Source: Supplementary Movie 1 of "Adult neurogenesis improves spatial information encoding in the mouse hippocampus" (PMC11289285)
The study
The authors use in vivo two-photon calcium imaging to ask how neurons born in adulthood affect the way the dentate gyrus (DG) represents space. They compare mice from regular or enriched cages, with or without irradiation that ablates neurogenesis, and mice whose adult-born neurons are silenced chemogenetically.

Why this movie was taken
It is an example of the raw recordings. The DG granule cell layer of an awake, head-fixed mouse is filmed through a window implanted above the hippocampus while the mouse walks on a manually rotated treadmill with a textured belt, in the dark. Neurons carry the red calcium sensor jRGECO1a, delivered by AAV (shown in grey, brighter when calcium rises); the labelling marks mature DG neurons. The mouse's experimental group is not stated. Single panel; acquired at 15 frames/s, registered for motion, every 10 frames averaged (about 0.67 s per displayed frame); 250 s in total, clock printed. Field 343.6 x 343.6 µm; scale bar 50 µm.

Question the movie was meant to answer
What calcium activity do labelled DG cells show while the mouse walks, in which cells and when?

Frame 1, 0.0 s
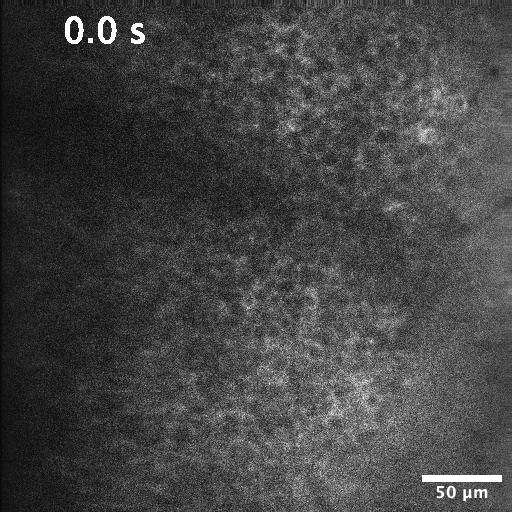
The granule cells of the dentate gyrus are near rest here, and most hold calcium close to baseline. They receive entorhinal input about the animal's surroundings and movement on their dendrites, and pass a sparser version to CA3 through their mossy fibres. Work elsewhere shows that strong feedforward and feedback inhibition keeps most of them silent at any moment, so similar places can be coded by different small sets of cells. When a granule cell fires, voltage-gated channels admit calcium, which binds jRGECO1a and brightens the soma. The recording asks which mature cells do this as the mouse walks; adult-born neurons, which may tune this activity partly through local inhibition, are not singled out by the label.

The cells pack into two patches as dim rings roughly 10 µm wide, as expected if the sensor fills the cytoplasm and spares the nucleus. The darker band between them is probably where the curved layer leaves the focal plane, though a vessel's shadow could also dim it. A few somata in the upper patch, and a small spot at the edge of the band, stand out modestly. One frame cannot say whether these are firing or simply express more sensor; only a later rise and fall can.

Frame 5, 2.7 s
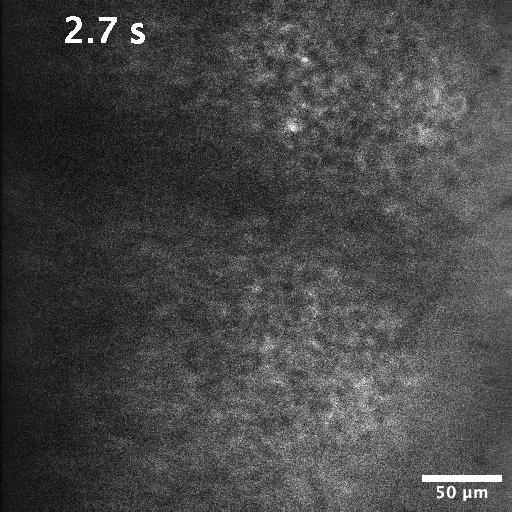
One mature granule cell at the lower border of the upper patch has probably begun firing, while most of its neighbours stay quiet. Its soma brightens by 0.7 s, peaks near 2.0 s and is still bright at 2.7 s. In visual cortex the jRGECO1a signal halves about 0.4 s after a stimulus ends (PMC4846379), so a rise lasting this long suggests repeated spikes or a burst that keeps reopening its calcium channels. About 45 µm away, a spot only about 5 µm wide stays dim until 1.3 s, peaks near 2.0 s and is fading by 2.7 s. It could be a process or the cap of a soma. The soma leads it, but fine structure is slightly softer across the field at 2.0 s, so a small focus shift may add to their shared peak.

The bright somata at the far side of this patch barely change, which favours high sensor expression over firing. The spot by the dark band dims, and rings in the lower patch blur, but the same focus shift could explain both. Two transients among so many cells fit sparse activity; without the belt position, neither can be tied to a place.

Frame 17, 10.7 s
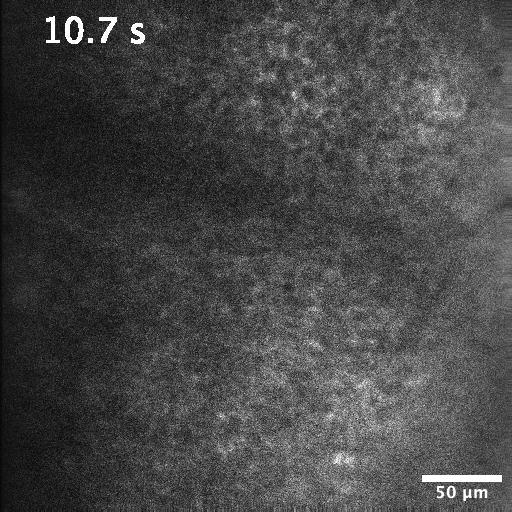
The active granule cell in the upper patch stops firing while a different cell, or a close pair, begins to build activity far away in the lower patch. The first soma is still bright at 4.0 s, dims from 6.0 s and matches its neighbours by 7.3 s. This rise and fall supports firing over high sensor expression. Pumps and exchangers probably clear its calcium once spiking ends, through local inhibition or because its entorhinal input changes as the mouse moves.

Near the far edge of the lower patch, the new signal rises weakly from 6 to 7 s and is strong at 10.7 s, so the two episodes overlap slightly and the handover has no silent gap. It is about 15 µm wide and probably spans two adjoining somata. Two small sites in the upper patch also take part: one by the dark band is weakly active from 4.0 to about 8 s, and another brightens from about 9 s. Separate timings make a shift of the whole field an unlikely cause. Most cells stay near baseline: activity passes between scattered cells, but a place sequence cannot be inferred without belt position.

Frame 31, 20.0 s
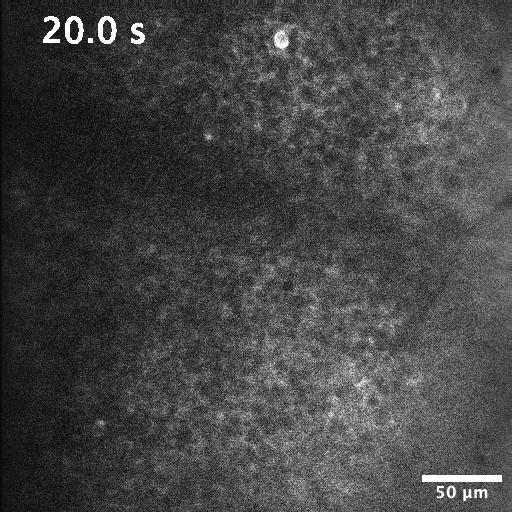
A granule cell at the outer edge of the upper patch switches on abruptly and becomes by far the most active cell so far, as the earlier lower-patch cell or pair falls quiet. That earlier signal is weak by 12.0 s and gone by 14.0 s. The new soma, about 10 µm wide, is inconspicuous at 14.0 s, intense at 15.3 s and still bright at 20.0 s. Such a fast rise and long plateau probably reflect a strong burst followed by repeated firing, with calcium entering faster than it is cleared. Abnormal calcium loading is possible; a later fall would argue against it.

Adjacent cells stay near baseline, so the drive is cell-specific, perhaps through its particular entorhinal inputs while inhibition restrains its neighbours. Smaller signals follow separate timings: one in the lower patch is brief near 15.3 s, another persists there to 20.0 s, and one beside the dark band stands out by 20.0 s. These may be processes or partly sampled somata.

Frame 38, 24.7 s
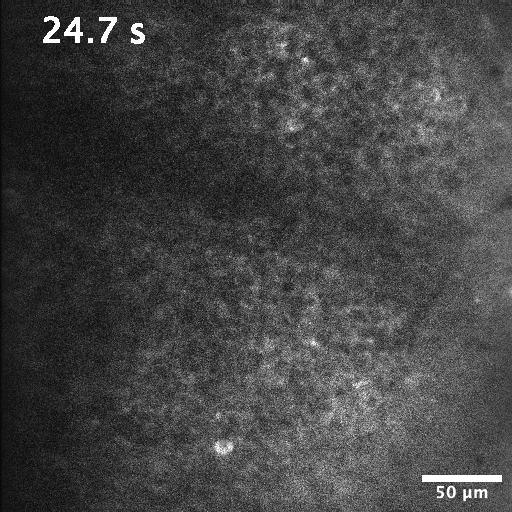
The strongly active granule cell in the upper patch winds down as one in the lower patch switches on, so the active set changes again while most cells stay quiet. The upper soma is still bright at 21.3 s, much dimmer at 22.7 s and near its neighbours by 24.7 s. Its decline makes lasting calcium overload unlikely; probably its spiking stopped and pumps cleared the calcium.

The lower cell is inconspicuous at 21.3 s, intense by 22.7 s and only slightly weaker at 24.7 s, which suggests a burst followed by continued firing. Calcium-bound sensor fills its cytoplasm around a darker nucleus, supporting a true soma. The handover need not mean that one cell inhibits the other; changing entorhinal input could drive both changes.

Smaller signals also turn over: those by the dark band and at the lower patch's outer edge fade, while others appear in both patches. Because several change together near 22 s, a slight focus shift may contribute to these.

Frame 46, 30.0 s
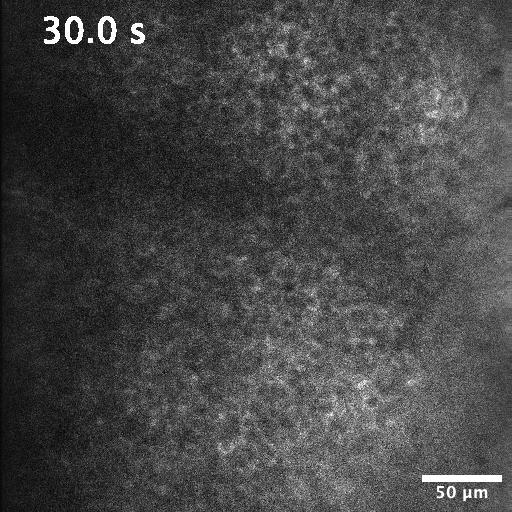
The lower-patch granule cell stops firing and clears its calcium, and no comparably strong cell has replaced it by 30.0 s, so the population returns to near silence. Its soma is still intense at 25.3 s, clearly dimmer by 26.7 s, a weaker ring by 28.0 s and close to its neighbours from 29.3 s. This fade over about 4 s is slower than expected after a single spike. Firing probably tapered off, or pumps and exchangers needed longer to remove a large calcium load; the averaged signal cannot separate these. Neighbouring cells stay visible throughout, so loss of focus is unlikely to explain it.

In the middle of the same patch, about 95 µm away, a narrow site about 5 µm long that had risen together with this soma near 22.7 s peaks again near 26.7 s and is gone by 29.3 s. It therefore stays active for about 6 s, as long as the soma, and the two may receive related input; it could be a process or the edge of another soma. Part of a soma in the upper patch is more fleeting, brightening only from 25.3 to about 27.3 s. The quiet gap shows that activity need not pass directly from one strong cell to another.

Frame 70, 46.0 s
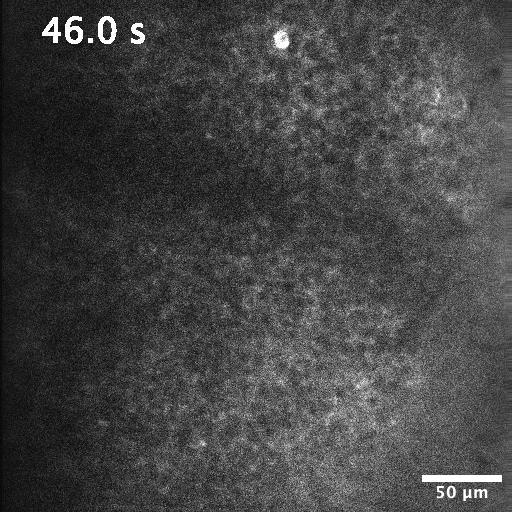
After several quiet seconds, small sites are recruited one after another, and then the granule cell at the outer edge of the upper patch becomes strongly active. It is the cell that fired near 15 s, since its centre lies within about 1 µm of the earlier one. It is inconspicuous at 40.0 s, rises within about a second to a plateau by 41.3 s and takes a second step near 45.3 s, reaching its peak by 46.0 s. The two steps probably reflect two bouts of firing, with calcium from the first not yet cleared, as if entorhinal drive strengthened. The onsets are about 26 s apart, so the cell is recruited repeatedly, but a place response cannot be tested without belt position.

Before it, a narrow site at the upper patch's border with the dark band is active from 34 to about 36 s; it was weakly active at 4 to 8 s, about 30 s earlier. A lower-patch soma then shows a faint ring near 36 s, and a site at that patch's edge by the dark band is active from 37 to 43 s. A short bright feature about 27 µm from the strong cell lasts from about 42.7 to 45.3 s, so it overlaps the first plateau and fades as the second step begins. A narrow feature in the lower patch stays bright through most of the interval, more consistent with high baseline signal than transient firing.

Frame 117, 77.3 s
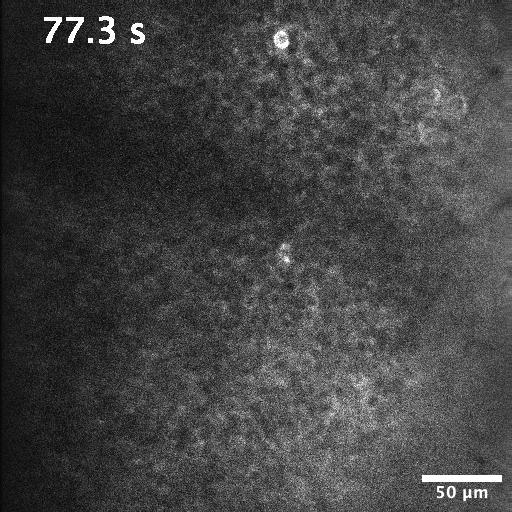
The granule cell at the outer edge of the upper patch falls silent and is recruited again, and other cells begin to repeat about half a minute after their own earlier activity. Its soma dims from 51.3 s, is near its neighbours from 56.7 to 72.0 s apart from a slight rise near 64 s, brightens again from about 74 s and is an intense ring in the same place at 77.3 s. Clearing its calcium between episodes shows that it stayed excitable, which again argues against overload. Its onsets near 15, 41 and 74 s are 26 and 33 s apart.

Two lower-patch sites that were active with it at 15 to 19 s are active with it again near 46 to 48 s. The lower-patch cell that was intense near 24 s forms a weak ring near 56 s, and the lower-patch soma that was faint near 36 s is a bright ring about 10 µm wide from 68 to 73 s. Cells with different timings sharing one repeat interval suggest a common variable, most simply a lap of the belt, though belt position is not shown.

New responders appear too: a branching process beyond the dark band is active until about 52 s, an upper-patch soma near 57 s, and a cell or close pair bordering the dark band from 74 s, peaking with the strong cell at 77.3 s. Most other cells remain near baseline.

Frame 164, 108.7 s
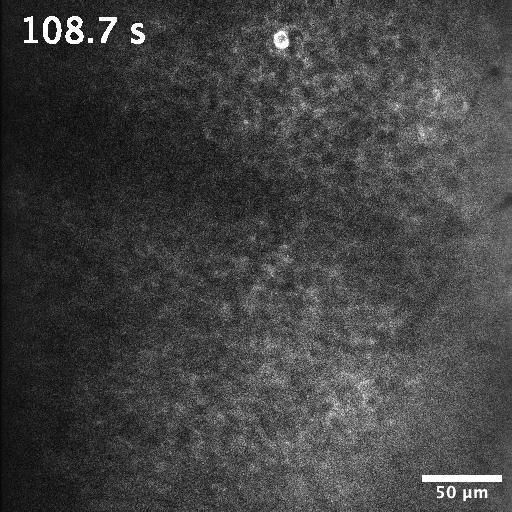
The granule cell at the outer edge of the upper patch completes another cycle, and the cell or pair beside the dark band is recruited with it again. The strong cell is weak by 83 s, near its neighbours from 88.0 to 102 s, rises from about 103 s and is intense from 107 to 108.7 s. Counting the fall of each episode, near 22, 52 and 83 s, its period is about 30 s. The dark-band site is almost gone by 82.7 s, then rises from 104 s, peaks near 105 s and is fading by 108.7 s. It leads the strong cell by 1 to 2 s both times, so the two are probably driven at neighbouring points of the same lap.

Another small spot, at the upper patch's border with the dark band, brightens at 80 s and more weakly at 107 s, as it did near 47 s. The lower-patch soma seen near 69 s is a ring again from 98 to 101 s, and an upper-patch far-side soma is active with it. Several cells thus repeat at their own points within a shared cycle, which favours place or lap-linked drive over random bursting. At a steady walking pace, however, elapsed time or a repeated movement would look the same.

Other sites fit no repeat yet: one at the lower patch's outer edge is strong from 81 to 85 s, and a soma ring there is active from 89 to 92 s, about 145 µm away. Most cells stay near baseline.

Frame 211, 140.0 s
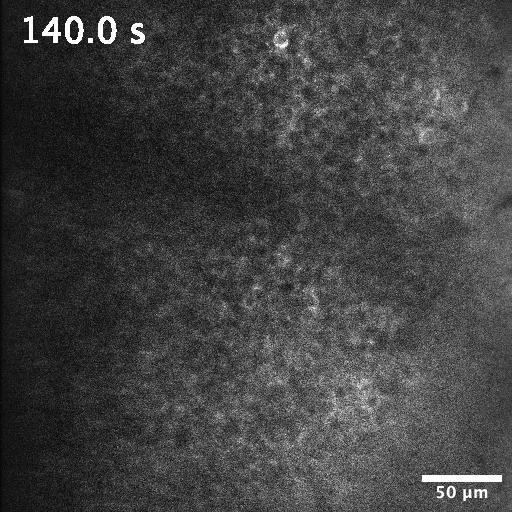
The granule cell at the outer edge of the upper patch falls silent and is recruited again, this time in two separate bouts. Its soma is dim by 114 s, near its neighbours by 119.3 s, strong at 135.3 s, less than half as bright at 138.7 s and rising again at 140.0 s. Because calcium drops between them, entorhinal drive or local inhibition probably interrupted its firing within one recruitment, perhaps because the mouse slowed. The site beside the dark band follows the second bout, active from 138 to 140.7 s after silence since about 110 s.

Lower-patch cells repeat in order during its silence. The soma ring last active at 89 to 92 s returns at 118.7 to 121.3 s. A soma nearer the dark band forms a faint ring at 126 s, as it had near 95 s, and a cell at the outer edge is active near 123 s, as it had been near 94 s. The soma of 98 to 101 s is active again, weakly and for longer, from 128 to about 137 s. Each repeats about 30 s after its own previous activity, which supports a shared lap or cycle with cells tuned to different points in it. Separate entorhinal inputs could time them without direct coupling.

A far-side upper-patch soma with high baseline brightens modestly around 121 to 127 s, so high baseline does not exclude firing.

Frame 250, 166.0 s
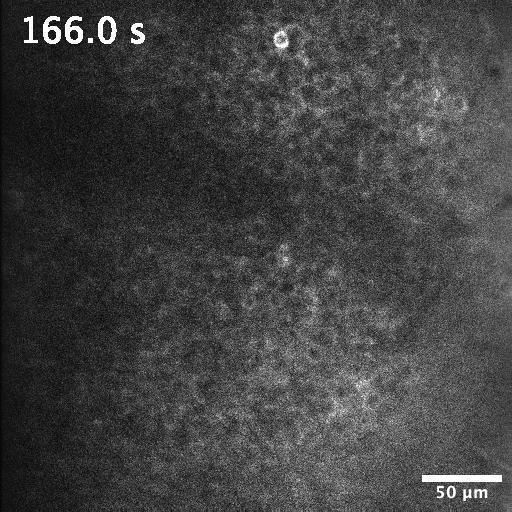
The granule cell at the outer edge of the upper patch finishes its second bout, falls silent and is recruited again. Its soma peaks near 142 s, is near its neighbours from about 148 to 163 s, weakly active from 164.0 s and an intense ring at 166.0 s. Its episodes end near 22, 52, 83, 113 and 145 s, so the cycle stays close to 30 s. The small spot at the upper patch's border with the dark band accompanies its peak at 142 s, and the pair on the lower side of that band is active from 164.7 s, again slightly ahead of the strong cell.

During its silence the lower patch repeats its own order: outer-edge cells near 151 and 154 s, a soma with a bright crescent near 157 s, and the soma about 85 µm from it near 161 s. Their previous episodes came near 119, 123, 126 and 131 s. Cells at many points of the cycle therefore keep their order, as expected if each is driven on one part of the belt, though belt position is needed to call this a place code.

At the crescent-shaped soma, an earlier signal near 143 s has a different form: a fuller ring, brightest on the opposite rim, with a process leading away. It is probably an overlapping neighbour rather than the same cell firing twice in one cycle, though a small depth change or input to a different side of one cell cannot be excluded. A narrow process-like site is active from 145 to 149 s.

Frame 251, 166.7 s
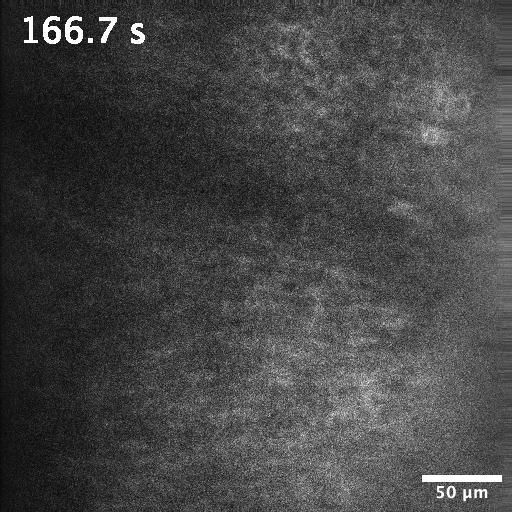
The film probably jumps to a different moment of the recording here, so the sudden loss of the active granule cell at the outer edge of the upper patch should not be read as the end of its firing. Its soma goes from an intense ring to background in 0.7 s, whereas in its earlier episodes it took several seconds to clear its calcium, and the site beside the dark band vanishes with it.

The signal of the whole layer also steps up by about 5%, undoing in one frame a slow decline of the preceding minutes that bleaching could explain, and the broad shading now matches the opening of the film much better than the moment before. Two diffuse spots, at the far side of the upper patch and near the dark band, lie where brighter spots stood at 0.0 s. Brain movement alone would not restore earlier brightness across the field.

The tissue is also displaced or moving in this frame: rings blur in both patches, and an edge strip about 10 µm wide has no real image data after motion correction. That could reflect a posture change or the start of scanning; the mouse is not shown. Whether the granule cell was still active is therefore unknown.

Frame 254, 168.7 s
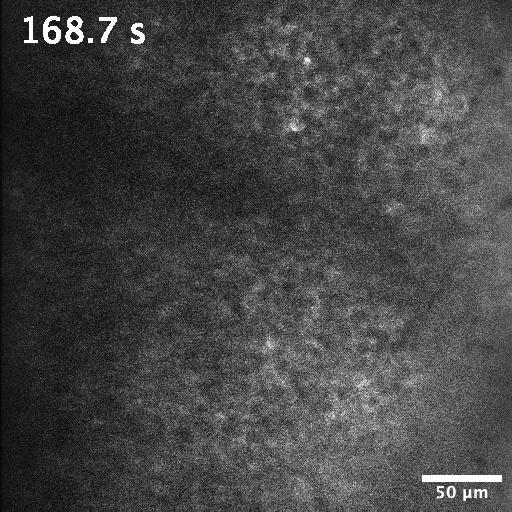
The film now repeats its opening, so these frames carry no new activity of the granule cell layer. Each image from 167.3 to 168.7 s matches the one shown at 0.0 to 1.3 s, down to the random grain, which two separate passes over the same place would not share.

The soma brightening at the upper patch's border with the dark band and the small spot about 45 µm from it are therefore the pair that began the film, not cells recruited after a movement of the brain, and the brief site in the middle of the lower patch belongs to the same moment. The spots at the far side and by the dark band are again those of 0.0 s.

The strong cell at the outer edge of the upper patch is silent because it is silent at the start of the recording. Its episode of 164 to 166 s is cut off rather than ended, so the length of that episode cannot be known.

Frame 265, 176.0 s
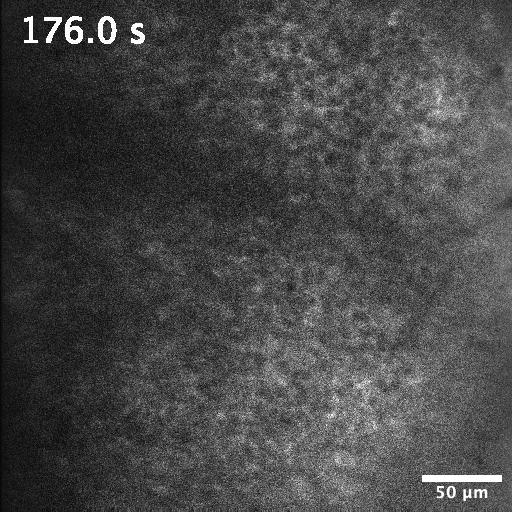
The first granule cell of the recording falls quiet again, but this is the stretch from 1.3 to 8.7 s shown a second time. The spot in the upper patch fades by about 170.7 s and the soma at the dark-band border by about 174.7 s, just as they did near 3 s and 7 s. No independent repeat of these cells has been seen.

The staggered fading still shows two sites clearing calcium on different schedules, which fits separate inputs or different amounts of firing. A narrow site near the dark band that is weakly active from 171.3 to 175.3 s is the one first seen at 4 to 8 s. At the lower patch's outer edge, the close pair of somata starts to rise, as it did from 6 to 7 s.

The strong upper-patch cell stays silent. That silence belongs to the start of the recording and says nothing about how its interrupted episode at 166.0 s ended.

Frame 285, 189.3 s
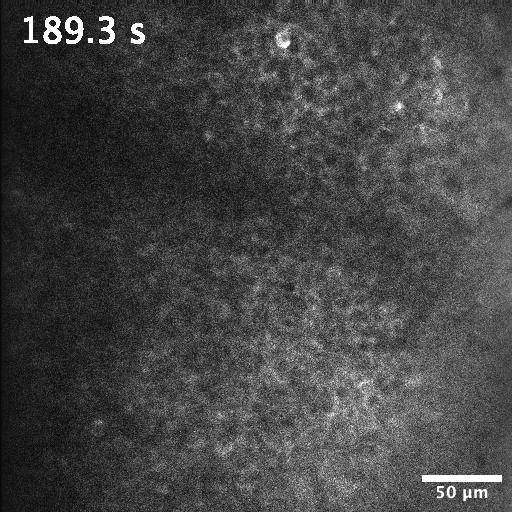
The granule cell at the outer edge of the upper patch goes through its first burst again, because these frames repeat 8.7 to 22.0 s. It is near its neighbours through 181.3 s, intense by 182.7 s and dimmer by 189.3 s, as it was at 14.0, 15.3 and 22.0 s. The apparent onset only about 18 s after that of 164 s is produced by the jump in the film, so it is no evidence that the cell's cycle shortened or that the mouse walked faster.

Seen twice, the sequence is clearer. The pair of adjoining somata in the lower patch is strongest near 178.0 s and gone by about 181 s, before the upper cell fires. With the upper cell, two small lower-patch sites become active; in the first pass these were also active during its next episode, near 46 s, so they probably share its timing of input. The site beside the dark band (187.3 s) and the one at the upper patch's far side (189.3 s) come later. Recruitment in this cycle is staggered and sparse.

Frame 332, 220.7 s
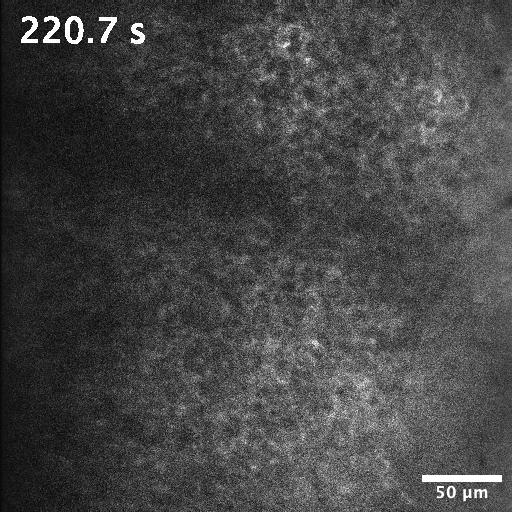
The granule cell at the outer edge of the upper patch finishes its first burst, rests and fires its second, as a repeat of 22.0 to 53.3 s. It is near its neighbours from about 195 s, active again from 208.0 s, at its peak from about 212.7 s and a dim ring at 220.7 s, matching its onset at 40.7 s and decline after 51 s. The 26 s between these onsets was already counted; this is not another lap.

Between its bursts the lower-patch soma is intense near 191.3 s and cleared by about 197 s, and the narrow site in the middle of that patch is active from about 190 to 196 s. Both therefore fire as the upper cell winds down. The narrow site brightens again at 220.7 s, corresponding to a weak signal near 53 s in the first pass, once more as the upper cell declines. Since it did so near 87 and 146 s as well, this order is supported by separate cycles, and would fit inputs from successive parts of the belt; position is needed to test it.

The bright feature about 27 µm from the upper cell is active from about 210 to 213 s, during the first plateau and before the second step. Most cells stay quiet.

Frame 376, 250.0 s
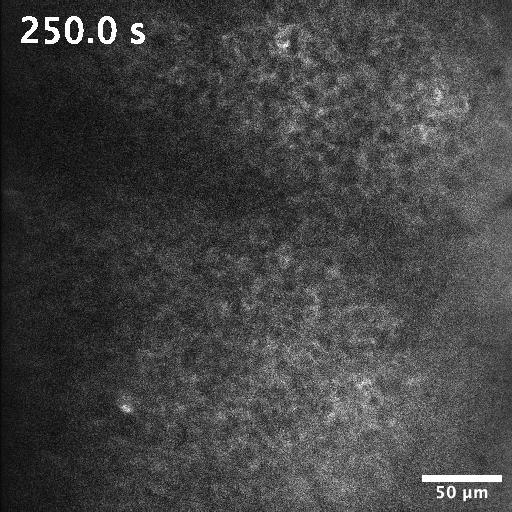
The granule cell at the outer edge of the upper patch runs through its third recorded episode again, since these frames repeat 53.3 to 82.7 s. It is near its neighbours until about 241 s, weakly active from 242.0 s, intense from 244.7 s and a dim ring at 250.0 s, as at 74.7, 77.3 and 82.7 s. The pair beside the dark band rises with it and is nearly gone by 250.0 s; this is the episode of 74 to 80 s, not a further one.

The other cells keep their first-pass order. Weak rings form near 224 s, including the lower-patch cell that had been intense in the previous cycle. The lower-patch soma that is active in every cycle forms a ring from about 236 to 240 s, before the upper cell. The small spot at the upper patch's border with the dark band peaks near 247 s, and a site at the lower patch's outer edge switches on by 249 s.

The layer shown therefore amounts to about 167 s of different activity, with scattered cells taking turns and a mostly silent majority. Within that time several cells recur at fixed points of a cycle of about 30 s; spatial tuning remains untested without belt position.

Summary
Granule cells receive entorhinal input and, under strong inhibition known from other work (PMC12697386), fire sparsely; spiking admits calcium, which brightens jRGECO1a. Only about 167 s of different activity is shown: after a jump at 166.7 s, the frames from 167.3 to 250.0 s repeat those from 0.0 to 82.7 s, down to the random grain. Within the unique part, most labelled cells stay near baseline while two dozen or more sites become active for seconds at a time. One soma at the upper patch's outer edge dominates. It starts firing near 15, 41, 74, 104, 135 and 164 s and returns to its neighbours' level in between, which shows repeated recruitment rather than high sensor expression or calcium overload. Its complete episodes end near 22, 52, 83, 113 and 145 s, about 30 s apart; the last is cut off by the jump. Other cells repeat at the same interval but at other points of the cycle, such as a lower-patch soma active near 36, 69, 100, 131 and 161 s.

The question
Mostly answered for which cells and when, not for why. Labelled cells show sparse calcium rises lasting about one to ten seconds, spread across both patches. Many recur about every 30 s in a consistent order: the dominant cell with a pair beside the dark band, then lower-patch cells (near 90, 120 and 151 s; 95, 126 and 157 s; 100, 131 and 161 s), then the dominant cell again. Others respond in only one or two cycles, and most show no obvious change. Among the 25 other sites followed, activity resembles itself most at a delay of about 30 s and again near 62 s. This is what laps of a belt would produce, but the frames show neither walking nor belt position. Faint events are uncertain because rings blur with small focus shifts, and the repeated section adds no laps. One mouse of unstated group cannot show any effect of adult-born neurons.

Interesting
First, cells at different points of the cycle share one period. I am confident of the recurrence and moderately confident that it marks laps, since granule cells recorded in mice running repeatedly along a treadmill belt can have single place fields (PMC7486408). Elapsed time or a regular change in movement would look similar at steady pace. Aligning activity to belt position and speed, then changing the texture, would separate these.

Second, recruitment changes from cycle to cycle. The pair beside the dark band is silent during the dominant cell's first two episodes, then active with the next four; a lower-patch cell intense near 24 s is weak near 56 s and then silent. Tuning may be appearing and fading, or slow depth drift may change which cells are sampled. I am unsure; traces over more laps and several depths would tell.

Third, at one lower-patch soma a crescent-shaped signal recurs near 95, 126 and 157 s, whereas a signal near 143 s has a different outline with a process. Two overlapping cells are likelier than one cell with two fields, with moderate confidence. Finer depth sampling would settle it.

